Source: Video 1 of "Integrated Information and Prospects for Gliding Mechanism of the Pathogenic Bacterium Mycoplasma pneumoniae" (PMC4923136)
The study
The authors bring together genetic, microscopy and structural information on M. pneumoniae, a small bacterium without a peptidoglycan layer that causes bronchitis and walking pneumonia in humans. Each cell basically has one membrane protrusion at a pole, called the attachment organelle, with which it binds to solid surfaces. The paper discusses how this organelle is built and how it might work.

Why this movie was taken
It is the source video for a panel of the paper's introductory figure, in which frames covering 20 s were coloured by time and overlaid. It shows a field of M. pneumoniae cells in a single greyscale panel that looks like phase contrast, with cells dark on a grey background. No fluorescent marker, mutant or drug treatment is mentioned for it. The strain, surface, medium and frame interval are not stated, and no clock or scale bar is printed. The text implies a cell length of about 2 µm. About half of the 719 frames in the file are duplicates.

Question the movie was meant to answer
How do individual cells and groups of cells behave over time, and do their positions or orientations change?

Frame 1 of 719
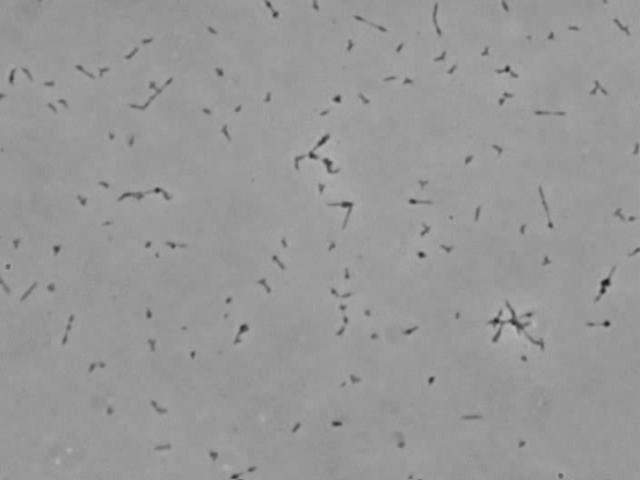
Mycoplasma pneumoniae cells are lying dispersed across what is probably a solid surface, since nearly all are in focus together. Each is a wall-less bacterium bounded by a single membrane, so an internal protein cytoskeleton, rather than peptidoglycan, has to give the cell its polarity. In other work, the attachment organelle at one pole carries the adhesin P1, with partner proteins P40/P90, on its surface, and these bind sialylated oligosaccharides on host cells or coated glass. A protein core inside braces the organelle. The same structure pulls the cell in gliding, organelle first, probably through repeated catch, pull and release (PMC4669176); its direct energy source was not known when this was filmed (PMC4959525).

Most cells here are short and single, many with a thicker, darker body and a tapered end, but the organelle itself cannot be told from a trailing tail at this resolution. Several are much longer and thread-like, perhaps dividing or incompletely separated cells. Others form bent chains or a branched cluster with projecting arms, through adhesion or failed separation. Orientations are mixed, with no common alignment that would suggest flow.

A single frame cannot show who is gliding. The coming frames test whether cells move independently along their long axes, pivot in place or stay anchored, and whether clusters restrain their members.

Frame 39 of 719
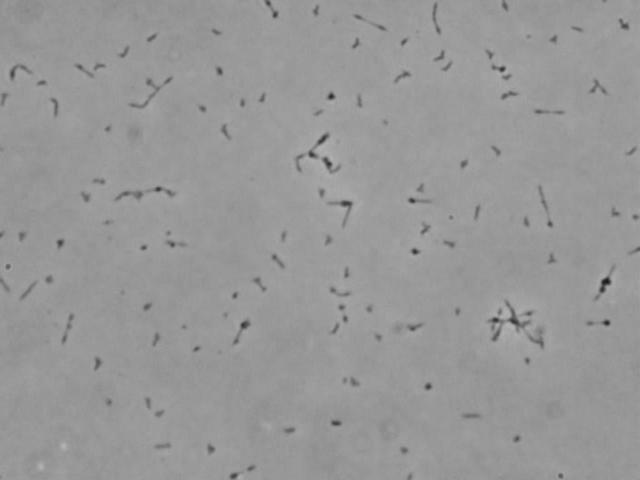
The short, single *M. pneumoniae* cells are gliding while staying attached. Many shift by about half a cell length or more and stay in focus, each with its own heading, so flow or stage drift cannot explain it. The adhesin-bearing organelle is probably pulling each cell forward, though the leading pole cannot be resolved.

Independent headings also change who touches whom. Two neighbours near the upper left converge into one curved body, and two cells further along the top edge meet, while another pair there draws apart. These are encounters and partings, with no evidence yet of lasting adhesion or division.

One cell above the bent chain behaves differently: it flips orientation between views, then blurs away in place. It is probably unbound, tumbling by Brownian motion and leaving the focal plane, which shows what movement without adhesion looks like.

The straight rods and the branched clusters barely move, but two assemblies are being drawn out. The dark-headed thread at lower left grows about a quarter longer as its folded tail opens, and the bent chain's right-hand end begins to unfold. Their ends are probably pulled in opposite directions by separate organelles, while firmer anchoring or balanced pulls could hold the others.

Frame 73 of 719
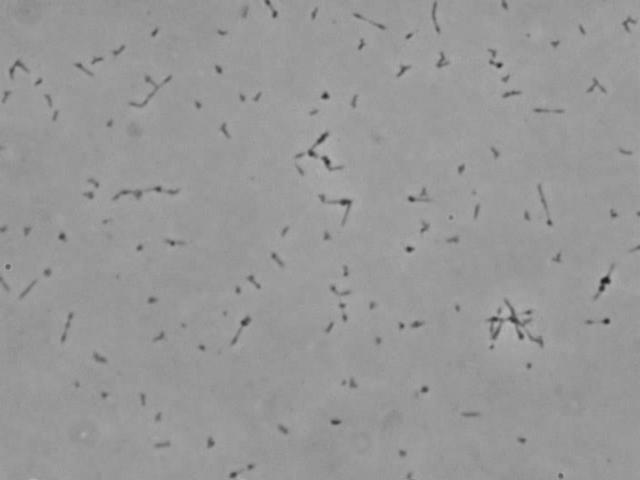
The attached *M. pneumoniae* cells keep gliding and also turn: a single cell near the upper right swings from nearly flat to steep while staying in focus. Probably the bound organelle steers as it pulls, although pivoting about one adhesion could look the same.

Contact between cells is often temporary. The curved body near the left edge resolves into two short cells, so that pairing was probably a passing encounter rather than fusion or division. The central cluster's hooked arm also breaks into separate pieces, suggesting that some members were only touching. Elsewhere a short cell reaches the end of the elbow-shaped chain, and two neighbours along the top close into a zigzag.

Around the star-shaped cluster, blurred bodies come and go before dark ones appear beside its lower arms. Another sharpens next to a cell to its left. These are probably suspended cells diffusing into the focal plane; lasting attachment is not yet shown. The straight rods remain still, but the dark-headed thread and the bent chain go on lengthening, which supports pulling on their ends.

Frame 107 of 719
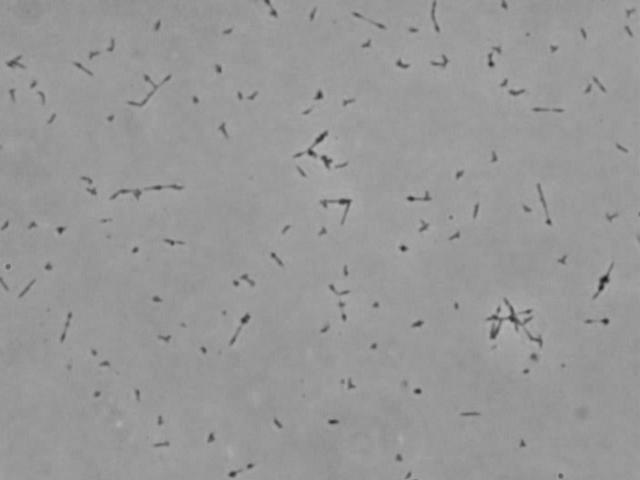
Approaching the surface, or another cell, does not guarantee capture. The body that had come into focus beside a cell left of the star-shaped cluster slips away, blurs and drifts off, while its neighbour stays sharp. A dark body at the cluster's lower arm also comes free and drifts off below it, going in and out of focus. Probably too few adhesin bonds formed to hold either against Brownian motion. The cluster's remaining arms barely change, so its core is held far more firmly than its visitors.

Attached cells keep gliding and turning, which continues to remake contacts. A short cell that has been closing on the dumbbell-like thread right of centre reaches the thread's free end late in the interval. The Λ-shaped pair near the upper right separates into two cells, and the small group in that corner splits. Meanwhile the angled group near the left edge folds tighter, and a single cell above the central cluster swings from upright to nearly flat. These partings without blurring fit independently gliding neighbours better than detachment from the surface.

The bent chain's right-hand end has now opened into line with the rest, and the dark-headed thread is slightly longer still. The other long threads hold their places and headings.

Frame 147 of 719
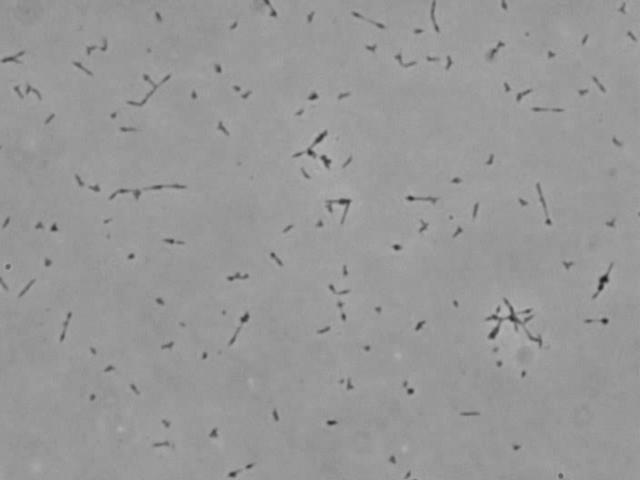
A suspended *M. pneumoniae* cell now appears to be captured by the surface. Below the branched chain on the left, a faint body drifts and darkens, then sharpens at one end while the rest stays blurred, and finally lies flat as a thin cell. It may be the cell that blurred out near this spot earlier, though its trace became too faint to be sure. This sequence fits one pole binding first and tethering the cell, with the remainder settling as more contacts form. The first pole is probably the adhesin-bearing organelle, though its identity cannot be resolved. The cell stays in focus to the end of this interval, unlike the bodies that slipped away earlier; whether it will glide is still open.

The dumbbell-like thread right of centre has recruited its visitor. The short cell swings into line at the free end and works outward, making the assembly about a third longer, while the dark end stays put.

Part of the upper-right group lifts: its dark member blurs at the end of the interval while its partner stays sharp. Below the star-shaped cluster, one visitor blurs away and another sharpens beneath the left arm. Elsewhere a small cell near the left edge joins its curved neighbour as a Λ, the arched pair above the lower-left thread closes up with a third cell, and a hooked pair along the top separates. The cell left of the bent chain swings steep, but the chain itself holds together.

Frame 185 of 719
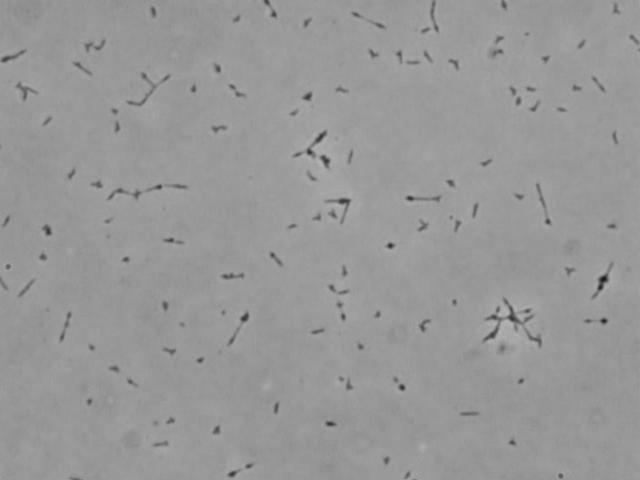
The *M. pneumoniae* cell captured below the branched chain now moves while bound, which answers the question left open. It shifts sideways by around half a cell length, swings from flat to steep and stays sharp. Gliding with turning fits best, since free tumbling would have blurred it, although pivoting about one adhesion could contribute.

A straight, thread-like body near the upper right parts into two short cells that then stay apart. It had kept its place and heading since the first frame. In other work, *M. pneumoniae* cells stop gliding while the organelle is duplicated, and renewed gliding then carries the old organelle away from the new one (PMC2759538), so a final separation after division fits; two cells held end to end by adhesion would look the same. A short member likewise leaves the angled group below the central cluster, whose two long arms hold. The V-shaped pair along the top opens, while two short cells near the left edge close together.

Below the star-shaped cluster, the body under the left arm blurs away. Another sharpens between the lower arms, lingers, drifts left and blurs, so coming close still does not secure binding.

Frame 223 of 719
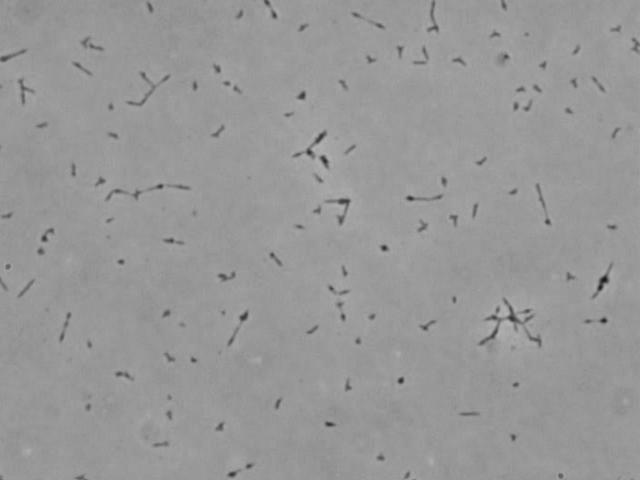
Gliding now assembles a chain from separate *M. pneumoniae* cells. Left of the lower-left thread, two short cells close the gap between them step by step, both in focus, and meet as a bent body. Some chains could therefore form by encounter rather than failed separation, though whether this contact holds is unknown. A cell also reaches the lower end of the upright thread along the top, and a short cell joins an arm of the angled central group.

The cell recruited to the end of the dumbbell-like thread now swings upward at the junction, while the thread's dark left end stays put. The upward curve is therefore a hinge between thread and recruit rather than one body bending, and the recruit is probably still pulling outward.

The star-shaped cluster's lower left arm lengthens as an outer member slides away from the core while staying joined. The cluster is thus not wholly still, although its core holds and further visitors below it sharpen, then vanish.

The cell captured below the branched chain turns nearly flat again and moves farther from its neighbour, strengthening the case that it is motile.

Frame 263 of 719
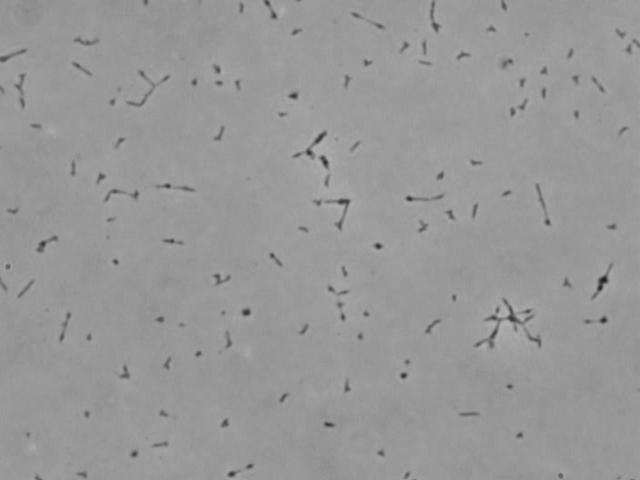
Two long *M. pneumoniae* assemblies that had been slowly drawn out now break. The bent chain on the left, which had been unfolding and lengthening since the first frame, parts at its middle early in the interval: its straight right-hand portion draws away while the hooked remainder stays near its old position. The lower-left thread with the dark head then breaks within a few frames. By then it was about 60% longer than at the start. The break leaves a compact dark body at the old head and a short hooked one at the other end, with the middle cleared. This retraction toward both ends suggests that the thread was stretched between two attachments and recoiled when a thin link failed. Opposed gliding probably supplied the tension. In other work, gliding of the old organelle provides the force that separates dividing *M. pneumoniae* cells (PMC2759538), but a broken adhesive contact would look similar here.

Elsewhere, the group near the left edge closes up, and a short cell lines up with the left arm of the angled central group. The captured cell turns and moves again. The other long threads and the star-shaped core hold, while a visitor now lies sharp against the cluster's lower left arm.

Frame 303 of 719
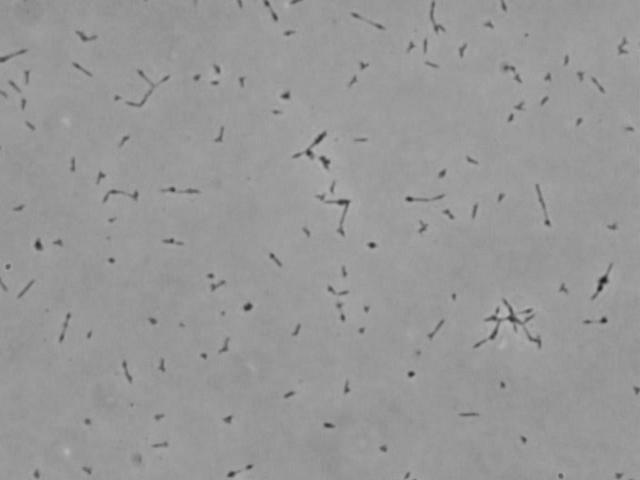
The break in the bent chain has freed one part to glide. Its straight right-hand portion now advances along its own length, away from the break and still in one piece, while the hooked remainder stays put. A long *M. pneumoniae* assembly can therefore travel as a unit, which supports the idea that tethering had held it still; which pole of its cells pulls is unresolved.

Other chains loosen as members glide apart: the group near the upper left edge disperses into separate in-focus cells, and the short cell lined up with the angled central group's left arm tips out of line. Lower left, a folded body opens into a thin rod, so its bend was a flexible hinge.

Suspended bodies still fail to bind. A compact one near the bottom left switches between sharp and blurred several times while wandering, so it is bobbing above the surface rather than detaching from it. Below the centre, a small body touches a dark cell, then drifts off and fades. The star-shaped cluster's visitor leaves the lower left arm, blurring, while its core and the other long threads hold.

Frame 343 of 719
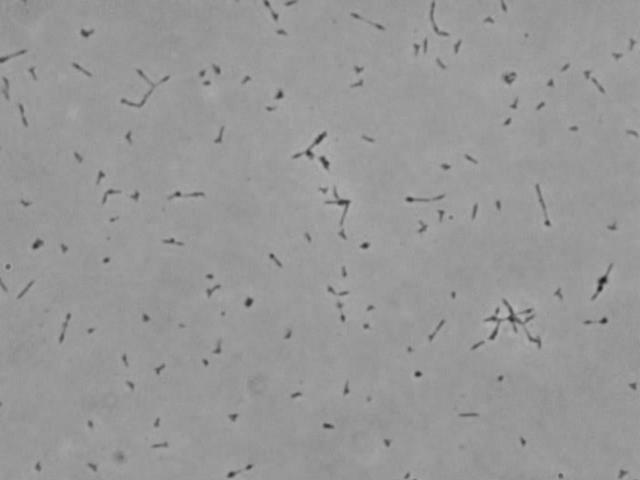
Tension and adhesion now take apart more of the multi-part *M. pneumoniae* assemblies. The hooked remainder of the bent chain holds as one body for most of the interval. Its thin span then fails abruptly, leaving a shortened hook and a compact cell to its right, both sharp and near their old places. As with the lower-left thread earlier, a stretched link between two anchored ends probably gave way and recoiled. Whether it was a last division bridge or an adhesive contact remains unresolved. The freed straight portion keeps edging away.

The thin rod at lower left separates into two cells, so the bend I called a flexible hinge was probably a junction between cells. Even the star-shaped cluster loses the outer piece of its lower left arm, while its core holds.

Gliding also builds contacts: a small cell glides up to the lower tip of the branched chain at upper left and joins it, near the upper left edge two short cells line up end to end, and another small cell reaches the upper end of a rod near the upper right. The other long threads hardly move.

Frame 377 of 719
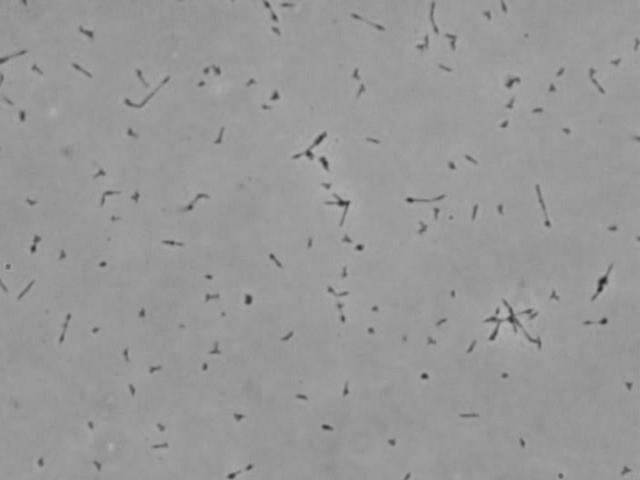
Opposed pulling is now visible as bending and recoil. The branched *M. pneumoniae* chain at upper left holds its Y shape almost to the end of the interval. Its upper-left arm then comes off abruptly, and the span it had been drawing sideways snaps straight. The arm was therefore loading the junction, probably through its own bound organelle, and the wall-less body sprang back once the link failed. Because both pieces remain sharp and near their old places, the failure was between cells, not at the surface.

The freed straight portion of the bent chain folds into an S: its dark-bodied end swings aside while the other end moves little. That end later blurs slightly, so it may be lifting off.

Other assemblies also part. The elbow-shaped chain along the top loses its lower piece, and the rod left of the star-shaped cluster divides into two cells that move apart. Further left, a short cell turns, drifts and blurs away, probably detaching. The star's core and other long threads still hold.

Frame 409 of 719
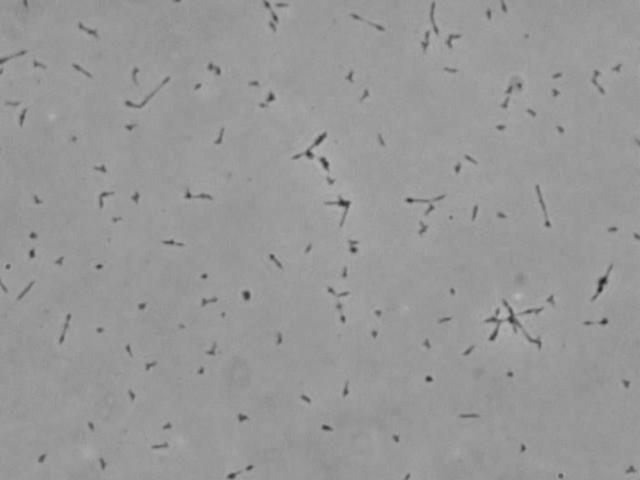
The straight piece freed from the bent chain now shows that partial detachment is reversible. Its dark-bodied end blurs further while its far end stays sharp and nearly in place, then swings toward line with the rest and sharpens again, with a short projection now turned upright. I suggested this end might be lifting off; it probably did, but adhesion at the far end kept it tethered until it settled again. Whether it has rebound is not shown. In contrast, the blurred body to its upper left keeps changing orientation without sharpening fully, so it is probably unbound or only loosely held.

In the upper-right group, one member blurs while a lower cell joins those still in focus, so part of a group can lift while the rest stays attached.

Gliding still remakes contacts. The stacked pair near the left edge separates, two cells below the angled central group come side by side, and a cell approaches the tip of the star's right arm. The star's core and the long threads hold.

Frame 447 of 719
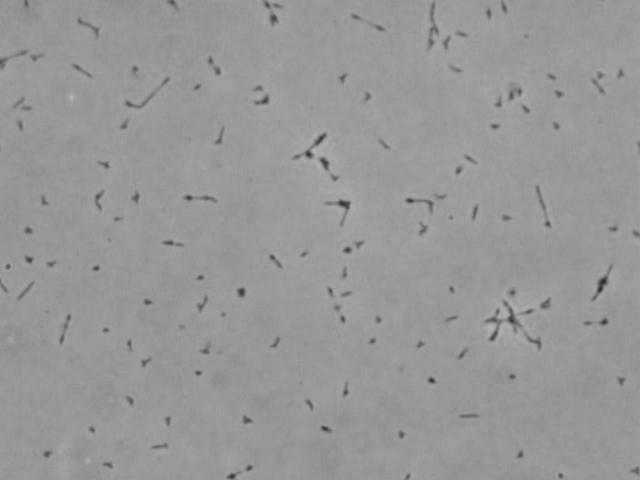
The dumbbell-like thread right of centre exchanges one partner for another. A short *M. pneumoniae* cell beneath it meets the thread's right-hand junction, making a Y, and the upper arm, the cell recruited there around frame 107, then comes off abruptly while both pieces stay sharp. Because that arm had joined by encounter, the link that failed was an adhesive contact between separate cells rather than a division bridge. The new contact outlasts the old, probably because opposed gliding overloaded the weaker link.

The straight piece freed from the bent chain settles further. Its upright projection tips into line, leaving a sharp, straight body, so rebinding is now more likely, though it has not resumed clear gliding. The hooked remainder folds its free arm downward, pivoting at its bend. The blurred body to the upper left fades out, consistent with being unbound.

Elsewhere, the hooked pair along the top separates into gliding cells, and near the upper right a small cell draws away from the tip of a rod that stays where it is. A suspended body sharpens above the star-shaped cluster, whose core holds; its capture is unproven.

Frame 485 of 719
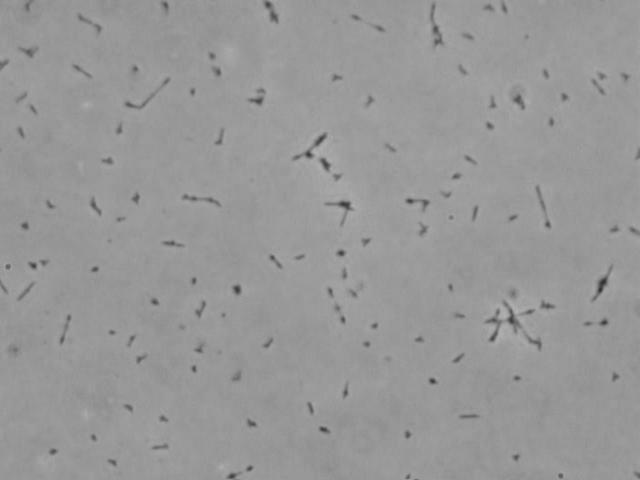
Opposed pulling is now probably drawing out the straight *M. pneumoniae* piece freed from the bent chain. It lies left of centre and keeps its length at first; then its compact dark left end swings open into line while its right end edges outward, leaving a longer, more even chain. An end cell unfolding outward fits best, and shows that the piece has bound the surface again at both ends. Farther left, the hooked remainder of the same chain gradually opens into a nearly straight rod without parting, so its joint is flexible.

Partners also change. Near the upper left edge, a long arm leaves its companion at the edge and meets a short cell as a V, while a short cell joins the foot of the upright thread along the top. The newer partner of the dumbbell-like thread right of centre stays attached and begins to shift back toward the dark end, while the discarded arm drifts away in focus.

One flat cell in the upright group below centre, still since the first frame, drifts from its neighbour and starts to blur, so it is probably losing its hold. The suspended body above the star-shaped cluster blurs again, so its capture failed. Another darkens and partly sharpens below centre-left; lasting attachment remains unproven. The star's core holds.

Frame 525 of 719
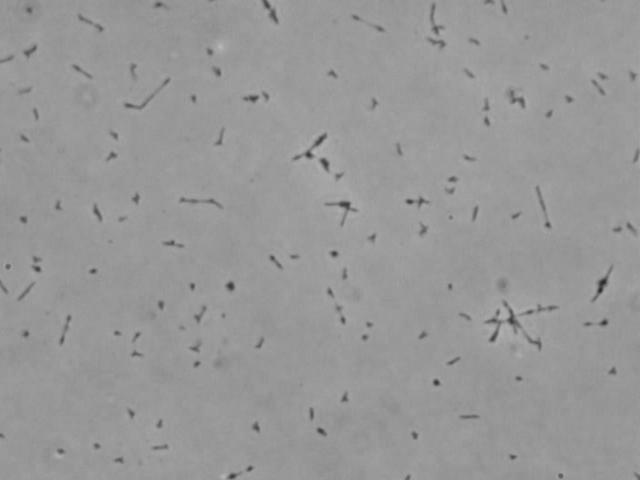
A glider probably lengthens the star-shaped cluster: the *M. pneumoniae* cell that had been nearing its right arm closes the gap and swings into line, forming one nearly straight, sharp arm. Clusters can therefore recruit attached neighbours while their core stays fixed, though the bond's strength is untested.

Other contacts give way or hinge. The foot of the upright thread along the top separates past mid-interval, leaving a nearly flat piece just below it. The short cell hanging from the dumbbell-like thread right of centre slides along it toward the dark end and swings across it as a cross. The stacked group left of it, nearer the top, opens sideways. The freed piece of the bent chain, left of centre, lengthens a little further.

Binding remains selective. The body that had partly sharpened below centre-left drifts off and blurs, so it was not captured, and the flat cell drifting from the group below centre fades out, completing its detachment. Another near the left edge sharpens, blurs and sharpens again, probably bobbing near the surface. In the upper-right group, the blurred member starts to come back into focus, supporting reversible lifting by a tethered cell.

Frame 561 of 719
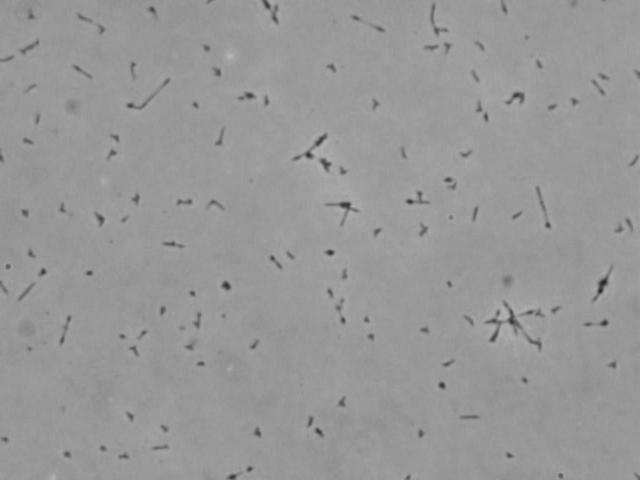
Tension breaks the *M. pneumoniae* piece freed from the bent chain, left of centre, which had been lengthening ever since it settled. It stays continuous for about half the interval, then parts abruptly near its middle, leaving a short dumbbell-like piece on the left and a caret-shaped piece on the right. Both remain sharp near their old places, so a stretched link between two anchored parts probably failed and recoiled, as in earlier threads. The same chain has thus been pulled apart at one junction after another. Whether this link was a division bridge or an adhesive contact remains unresolved.

The star-shaped cluster loses the outer part of its newly extended right arm late in the interval, so that recruitment was probably a weak, temporary contact; the core holds. By contrast, the short cell on the dumbbell-like thread right of centre keeps its contact while it passes across the thread and ends upright above it.

Joints elsewhere hinge: the right end of the thread near the upper left corner swings sharply downward and its joint begins to open. The upper-right group opens into an arch as its lifted member settles fully into focus. Near the left edge, a dark cell glides away from its partner toward a rod's tip. Below them, the bobbing body blurs away and does not return to focus, so stable capture failed.

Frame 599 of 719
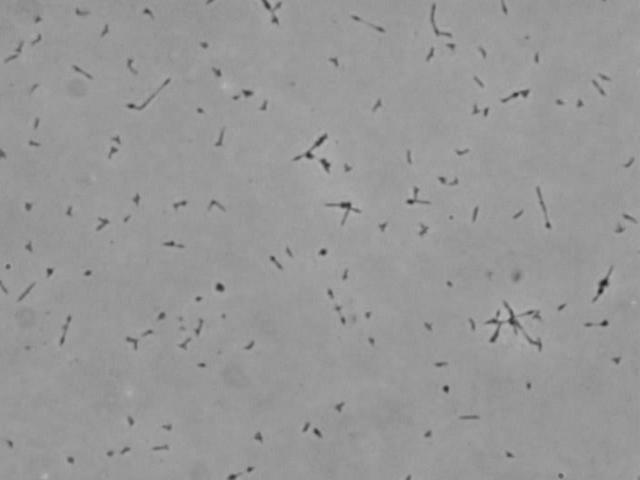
Joints between attached *M. pneumoniae* cells keep hinging and parting, and freed members then move alone. The upper-right group, an arch at first, unfolds into a nearly straight chain while staying sharp, so its cells are linked flexibly rather than fixed at an angle. Near the upper left edge, a straight rod holds until late, then parts quickly; one piece ends beside the neighbouring cell. This rod is the pair that met as a V by frame 485 and has since opened into line, so the link that broke was an adhesive contact made by encounter. Pulling by separate organelles probably overloaded it. The thread near the upper left corner also parts early into two cells. The piece freed from the foot of the upright thread along the top swings from flat to steep, which fits gliding with turning.

Contacts also form: at lower left, two short cells meet as a Y. The dark cell near the left edge instead moves away from the rod's tip, so its earlier approach brought no lasting contact.

Below the thread near the upper left, a suspended body sharpens briefly, then blurs, another failed capture. The dumbbell-like piece left by the broken chain rocks one way and then the other, while its caret-shaped partner and the star's core hold.

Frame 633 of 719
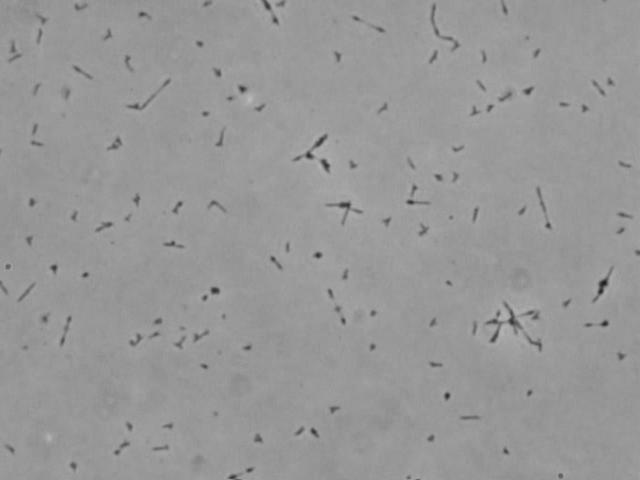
The upper-right *M. pneumoniae* chain, having unfolded into a nearly straight line, now breaks: it stays continuous until late, then parts abruptly into a slender piece on the left and a compact dark cell on the right. The freed tip of the slender piece blurs briefly, so it probably lifted off the surface as it recoiled. Straightening was probably the sign of outward pulls bringing the chain under tension until its weakest link failed, as in earlier threads. Along the top, the side arm of the dark branched group also comes away.

Gliding builds contacts just as readily. A short cell reaches the foot of the upright thread and stays joined there through the later part of the interval, a site that has gained and lost partners before. Two pairs on the left side close up, while the small cell beside the dark compact body draws almost against it. Below those pairs, the bent piece left from the hooked part of the old chain flattens gradually into a line, so its joint hinges without parting.

Above the star-shaped cluster, a suspended body sharpens briefly and then fades, another failed capture. The star's core holds throughout.

